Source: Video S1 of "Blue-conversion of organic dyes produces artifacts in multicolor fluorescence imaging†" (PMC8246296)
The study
The authors examine how common organic dyes behave under ordinary laser illumination, and whether this matters when two proteins are imaged in separate colour channels. Their test pair is EGFR, a membrane receptor, and Tensin2.

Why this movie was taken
It is one of two films of COS7 cells coexpressing RFP-tagged EGFR and SNAP-tagged Tensin2. Here SNAP-Tensin2 should be labelled with the far-red dye Alexa Fluor 647; the companion film uses the dye CF660R. Only one greyscale panel is shown, taken to be the red channel (about 572-624 nm, 561 nm laser), which is meant to report RFP-EGFR at the lower cell surface by TIRF. The far-red Tensin2 channel is not shown. The methods indicate fixed cells for this experiment. Exposure is 500 ms; the 90 frames probably cover the 45 s of continuous imaging given for the matching figure. No clock or scale bar is printed.

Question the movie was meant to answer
Does the signal in the red channel, in brightness or distribution, change during continuous imaging, and if so where and how?

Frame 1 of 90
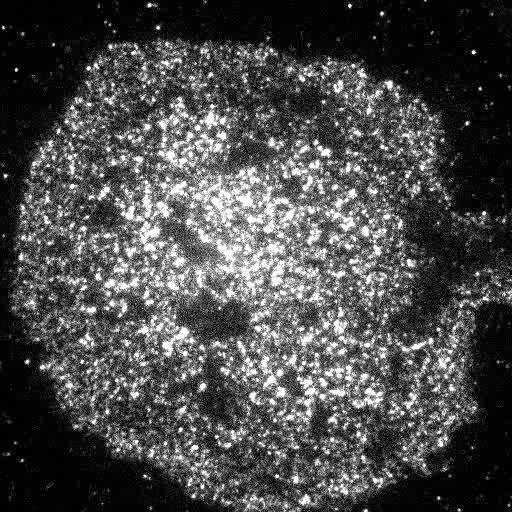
A COS7 cell lies spread on glass, and the evanescent field lights only its lowest 100-200 nm or so: the ventral plasma membrane and the cytoplasm just above it. RFP-EGFR occupies this membrane as fine, dense puncta reaching to the cell margin, as expected for a receptor distributed over the whole surface. The puncta are probably receptor clusters, some perhaps in coated pits or in endosomes near the membrane; this frame cannot separate these. EGFR normally diffuses, dimerises on binding ligand and is internalised, but fixation should have stopped this traffic.

The receptor signal is strongest under the cell centre and weak in several smooth patches, where the membrane probably arches away from the glass or holds little EGFR. Sparse spots outside the cell are probably material stuck to the glass.

Tensin2, an adaptor that in other cells links integrin adhesions to actin, carries Alexa Fluor 647 and should be invisible in this channel. No Tensin2-like pattern stands out, so the starting image is consistent with EGFR alone. The experiment asks whether that holds under continuous laser light. RFP bleaching should dim the puncta where they stand; new signal in a fixed cell would instead suggest a change in a fluorophore, such as the far-red dye becoming visible here, rather than receptor movement.

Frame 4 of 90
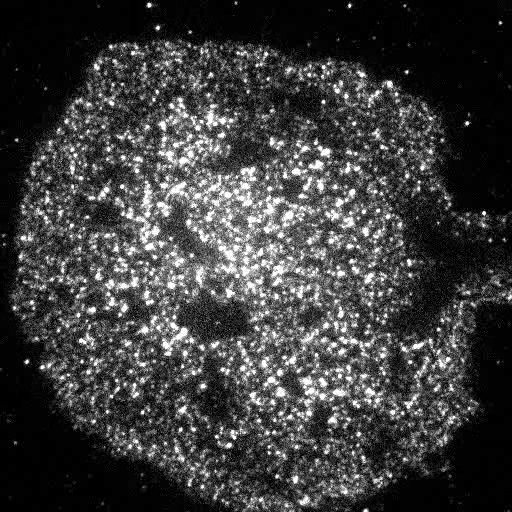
RFP-EGFR is losing fluorescence where it sits, most likely by photobleaching, over roughly the first 1.5 s of illumination. The smooth glow between puncta fades progressively, most clearly under the cell centre, so individual puncta stand out more sharply. The brighter clusters that can be followed keep their positions, and the cell margin and receptor-poor patches stay put, as expected if fixation has stopped receptor traffic.

The diffuse component probably comes from sparse receptors or an internal RFP-EGFR pool just above the membrane. A cluster with many RFP copies can lose several and remain visible, whereas a lone molecule disappears in one step. The sharpening therefore need not mean that EGFR is clustering.

Outside the cell, several spots vanish while a few others appear, so some are probably single fluorophores blinking or bleaching on the glass. No distinct Tensin2-like pattern has emerged; any small dye-derived contribution would be hidden by the still-strong EGFR signal.

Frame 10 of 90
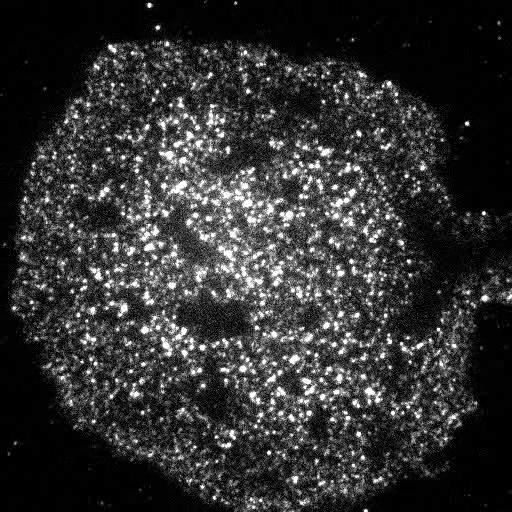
RFP-EGFR keeps bleaching in place over about another 3 s. The haze between puncta thins gradually, most clearly under the cell centre, and many weaker puncta fade, leaving a sparser set of bright clusters at unchanged positions. The receptor-poor patches neither fill in nor shift, so the pattern is being thinned by fluorophore loss, with no sign that EGFR is moving, clustering or being internalised.

A few spots run against the trend: one at the edge of the process leaving the cell is clearly brighter than before. Red fluorescent proteins can blink, returning from dark states, so an isolated gain does not show that Alexa Fluor 647 has become visible here. Dye conversion should instead build up at many sites, in Tensin2's own distribution, and no such pattern has appeared. Off the cell, some spots disappear while several bright ones persist, so this stuck material is probably mixed: few-fluorophore spots alongside brighter, more stable particles.

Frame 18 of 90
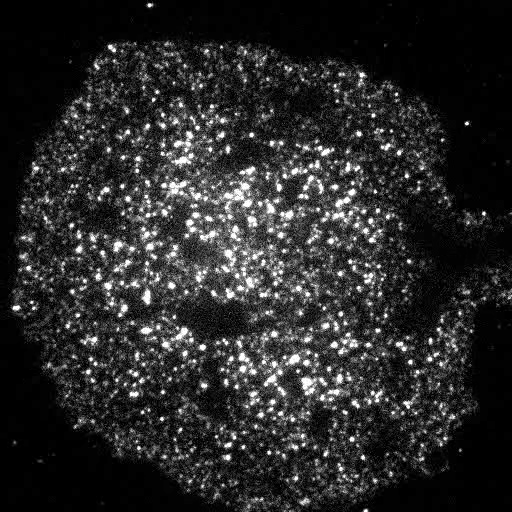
RFP-EGFR keeps losing fluorescence over these roughly 4 s, more gradually than at first, as expected when the easily bleached molecules go early. The diffuse signal thins further, especially between the central receptor clusters and along the lower cell margin, while many recognisable clusters keep their positions.

Individual puncta are less steady than the overall trend. The one that had brightened beside the process drops back by about half in a single step, while others brighten, such as one at the cell margin opposite that process. Strong losses still outnumber strong gains by about three to one, so blinking and bleaching of a few RFPs per cluster could account for most of this.

The elongated central receptor-poor patch becomes interrupted as puncta light up across it, though the large patch beneath it persists. The patch is therefore not empty of protein; fluorophores there were dark or too dim to see, and either recovered RFP or a newly visible dye could have lit them. Scattered gains without a spreading Tensin2-like pattern cannot yet tell these apart.

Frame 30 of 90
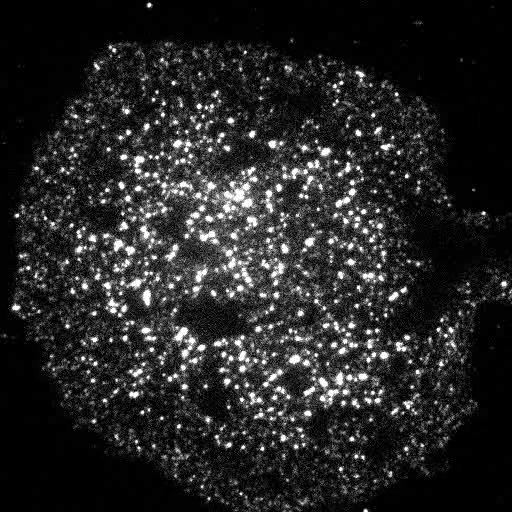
New point signals are now switching on across the cell interior while the diffuse RFP-EGFR pool goes on bleaching, most clearly toward the margins. Over these roughly 6 s about 70 bright puncta appear where little signal stood before, many under the cell centre and near the base of the process; a similar number, about 85, are lost, including several in the upper central group. Clusters beside the large receptor-poor patch, the patch itself and the cell outline stay put.

Most new puncta reach full brightness within about 1 s and then hold both place and brightness. A vesicle or receptor cluster moving in would be expected to travel or brighten gradually, so fluorophores turning on in a fixed cell explain this better.

RFPs returning from dark states could do it, and so could Alexa Fluor 647 converted to a red-emitting product; two of three other far-red dyes tested elsewhere gained signal under 561 nm excitation after red illumination (PMC11543600). The companion film, probably with CF660R, shows few such gains, which favours the dye, though it is another cell and possibly displayed differently. Losses matching gains do not argue against conversion, because a converted dye also bleaches.

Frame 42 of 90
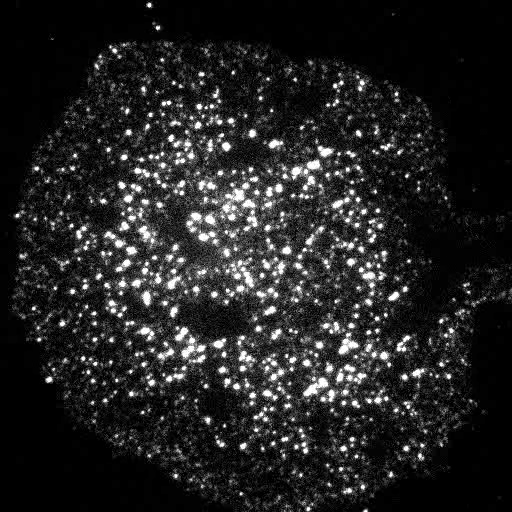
Signal is being added to the cell interior about as fast as bleaching removes it. Over these roughly 6 s the margin loses about a sixth of its remaining signal, most visibly along the upper margin, and the process more, yet the centre barely dims and the area covered by bright puncta grows slightly. The contrast between centre and margin therefore comes partly from new puncta under the centre, and not only from RFP-rich EGFR clusters outlasting sparse receptors.

Some gains last. A small group beside the elongated receptor-poor patch grows brighter as extra sites light up next to members that keep their places, and it stays bright for several seconds. A short slanting row emerges between the centre and the process as single sites turn on one after another.

Sites that switch on and remain lit without shifting fit dye conversion on a fixed structure better than clusters or vesicles drifting in the evanescent field. If the dye is Alexa Fluor 647, these sites would mark Tensin2 rather than EGFR; without the Tensin2 channel that remains probable, not shown. The large receptor-poor patch stays open, so new signal follows some underlying pattern and is not spread over the whole cell.

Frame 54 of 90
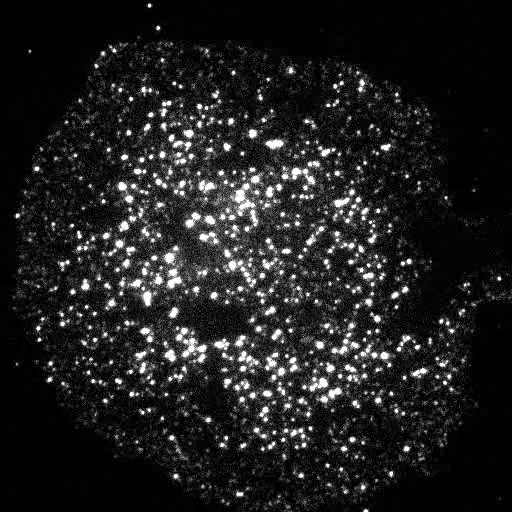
Bright puncta are still switching on and off site by site while the diffuse RFP-EGFR pool bleaches slowly over these roughly 6 s, most noticeably in the upper margin and the process. Under the cell centre many clusters hold position and brightness, including those bordering the large receptor-poor patch. The bright group beside the elongated patch loses a minor member but survives, and several clusters toward the upper right and in the dense lower group dim or break into separate spots.

A curved row near the slanting one is completed in about 3 s, but most of its members were already lit; a few missing sites come on between them and none slides along. A row built up this way most likely traces a fixed structure whose fluorophores become visible one at a time. Neighbours need not light up together for that, so a membrane fold or cytoskeletal track in motion is not required.

Converted Alexa Fluor 647 on Tensin2-bearing adhesions or actin is a plausible source of the row; recovering RFP on receptor clusters is less likely, since the same RFP rarely does this in the companion film. Gains no longer exceed losses, so the population of bright puncta is roughly steady.

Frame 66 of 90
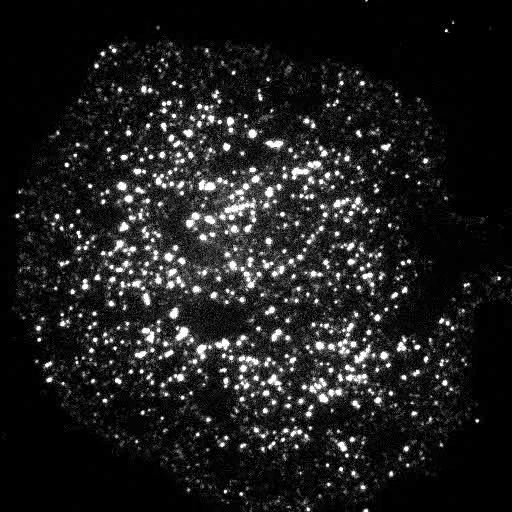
Single sites keep turning on and off under the cell centre, with no sign that puncta are travelling. The compact cluster at the upper end of the elongated patch loses part of its signal abruptly early in this interval, and within about 1 s another site completes a tight row just beneath it. Other members of the row were already lit, and no spot passes between the two places, so this need not be an exchange of receptors or vesicles; two independent events close together would look the same. The row then stays lit for roughly 3 s.

The slanting row between the centre and the process becomes longer because another site lights up at the end farther from the process, while its earlier members keep their places. Stationary additions again fit fluorophores appearing on a fixed structure, probably converted Alexa Fluor 647 on Tensin2, and give no support to the cell being alive or poorly fixed.

Clusters bordering the large receptor-poor patch largely hold, while groups toward the process and in the lower cell change member by member. The diffuse pool thins only slightly, mainly near the upper margin and in the process, so most easily bleached RFP has probably gone.

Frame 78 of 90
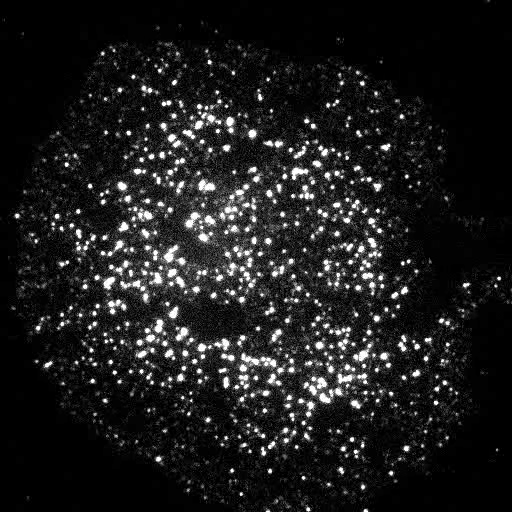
The slanting row between the centre and the process breaks up because individual members go out, not because the row leaves as a unit. After about 4 s of little change, two bright members vanish between one frame and the next, but the punctum between them and others on either side stay lit in their places. A shared fold or tubule shifting out of the evanescent field should have taken the whole stretch with it. Separate fluorophores bleaching or blinking off on an immobile structure explain the gaps better.

The same holds for the tight row beneath the upper end of the elongated patch, which thins into separate spots as some sites switch off and others remain. Nearby, the bright group beside the patch persists, as do the large receptor-poor patch and many clusters bordering it.

New puncta still appear elsewhere, about 80 over these roughly 6 s, and replace those lost, while the diffuse RFP-EGFR pool changes little. Continued supply after most of the RFP has bleached fits slow conversion of a reservoir of far-red dye, probably on Tensin2; the single channel cannot name the reservoir directly.

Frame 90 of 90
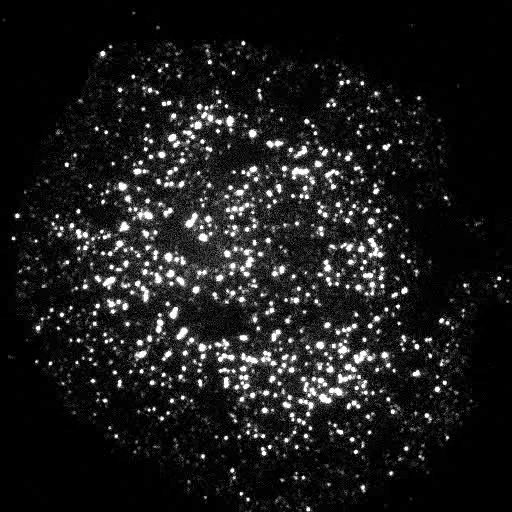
Most surviving bright puncta hold their places in these last 6 s, while sites under the cell centre go on switching on and off. The compact pair above the bright group beside the elongated patch is lost in abrupt steps within about 2 s and does not return. Two members of the bright group come to look like one elongated spot, but neither moves: new signal appears in the gap between them, while a lobe of another member is lost. In the dense lower group, spots are replaced while the group survives. The large receptor-poor patch stays open, and the diffuse pool hardly changes.

More than half of the 300 strongest puncta are now at least three times brighter than those sites were at about 4.5 s, compared with about one in sixteen in the companion film, probably labelled with CF660R. RFP bleaching explains the fall in diffuse signal in both films; these stationary, lasting gains need another source. Converted Alexa Fluor 647 is the likeliest, which would make many late puncta a Tensin2 signal in the channel meant for EGFR. The films show different cells and may be displayed differently, so comparison with this cell's far-red channel or with unlabelled SNAP-Tensin2 is still needed.

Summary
EGFR is a plasma-membrane receptor that can cluster and be internalised. TIRF reports RFP-EGFR only at the COS7 cell's lower surface and in the cytoplasm just above it. At 0 s, dense puncta and diffuse signal reach the cell margin. By about 4.5 s (frame 10) the cell has lost about a third of its signal, mostly from the diffuse pool and where it stood, most likely because RFP bleached.

From roughly 5-10 s a second process becomes visible: single puncta switch on, typically within about 1 s, keep their places and often stay lit for more than 10 s before going out. By about 20 s (frame 42) the margin and process are dim, while bright puncta dominate under the cell centre, many of them at sites that were dim before. Gains then roughly balance losses. One slanting row is built up site by site, lengthens by about 32 s (frame 66), and is broken by about 39 s as separate members go out.

By about 44 s (frame 90) the cell outline and the large receptor-poor patch are still recognisable. The pattern changes because fluorophores turn on and off at fixed sites; no travel of receptors or vesicles is seen.

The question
Yes, both brightness and distribution change. Diffuse signal falls across the cell, fastest early (frames 1-10), to about a quarter of its start. Bright puncta do not follow it: the area they cover rises slightly between frames 18 and 42 and then holds. The margin keeps about 18% of its first-frame signal, but the centre about half, because new puncta appear mainly there.

Bleaching explains the dimming, not the lasting gains. In the companion film, probably CF660R with the same RFP-EGFR, signal falls everywhere, centre and margin alike, and few sites switch on. RFP recovery alone should have appeared there too. The likeliest source is therefore Alexa Fluor 647 converted to a red-emitting product at Tensin2 sites; comparable conversion is known for some other far-red dyes (PMC11543600). This is an inference: the films show different cells, the dye assignments are probable, any display rescaling would distort brightness comparisons, and the Tensin2 channel is not shown. If it is right, late images would overstate overlap between EGFR and Tensin2.

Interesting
1. Rows of puncta form and break site by site, with neighbours no more synchronous than chance. They may trace Tensin2 on adhesions or actin; tensins elsewhere occupy punctate structures at focal adhesions (PMC2680019). I am fairly sure that the rows are stationary, but unsure of their identity. Imaging the far-red channel with actin and an adhesion marker would test this.

2. Late puncta concentrate under the cell centre while the margin and process become sparse. Tensin2 may be richer there, or red illumination may be stronger; long-lived EGFR clusters contribute less than they first seem to. I am confident of the pattern, and moderately confident that new signal, not only survival, produces it. The far-red image and an illumination profile would help.

3. The large receptor-poor patch below the elongated one persists for the whole movie, with bright clusters along its border. The membrane may arch away from the glass there, or a structure may exclude both proteins. I am confident that it persists, but only moderately confident that arching is the cause. Variable-angle TIRF with a membrane dye would separate height from exclusion.

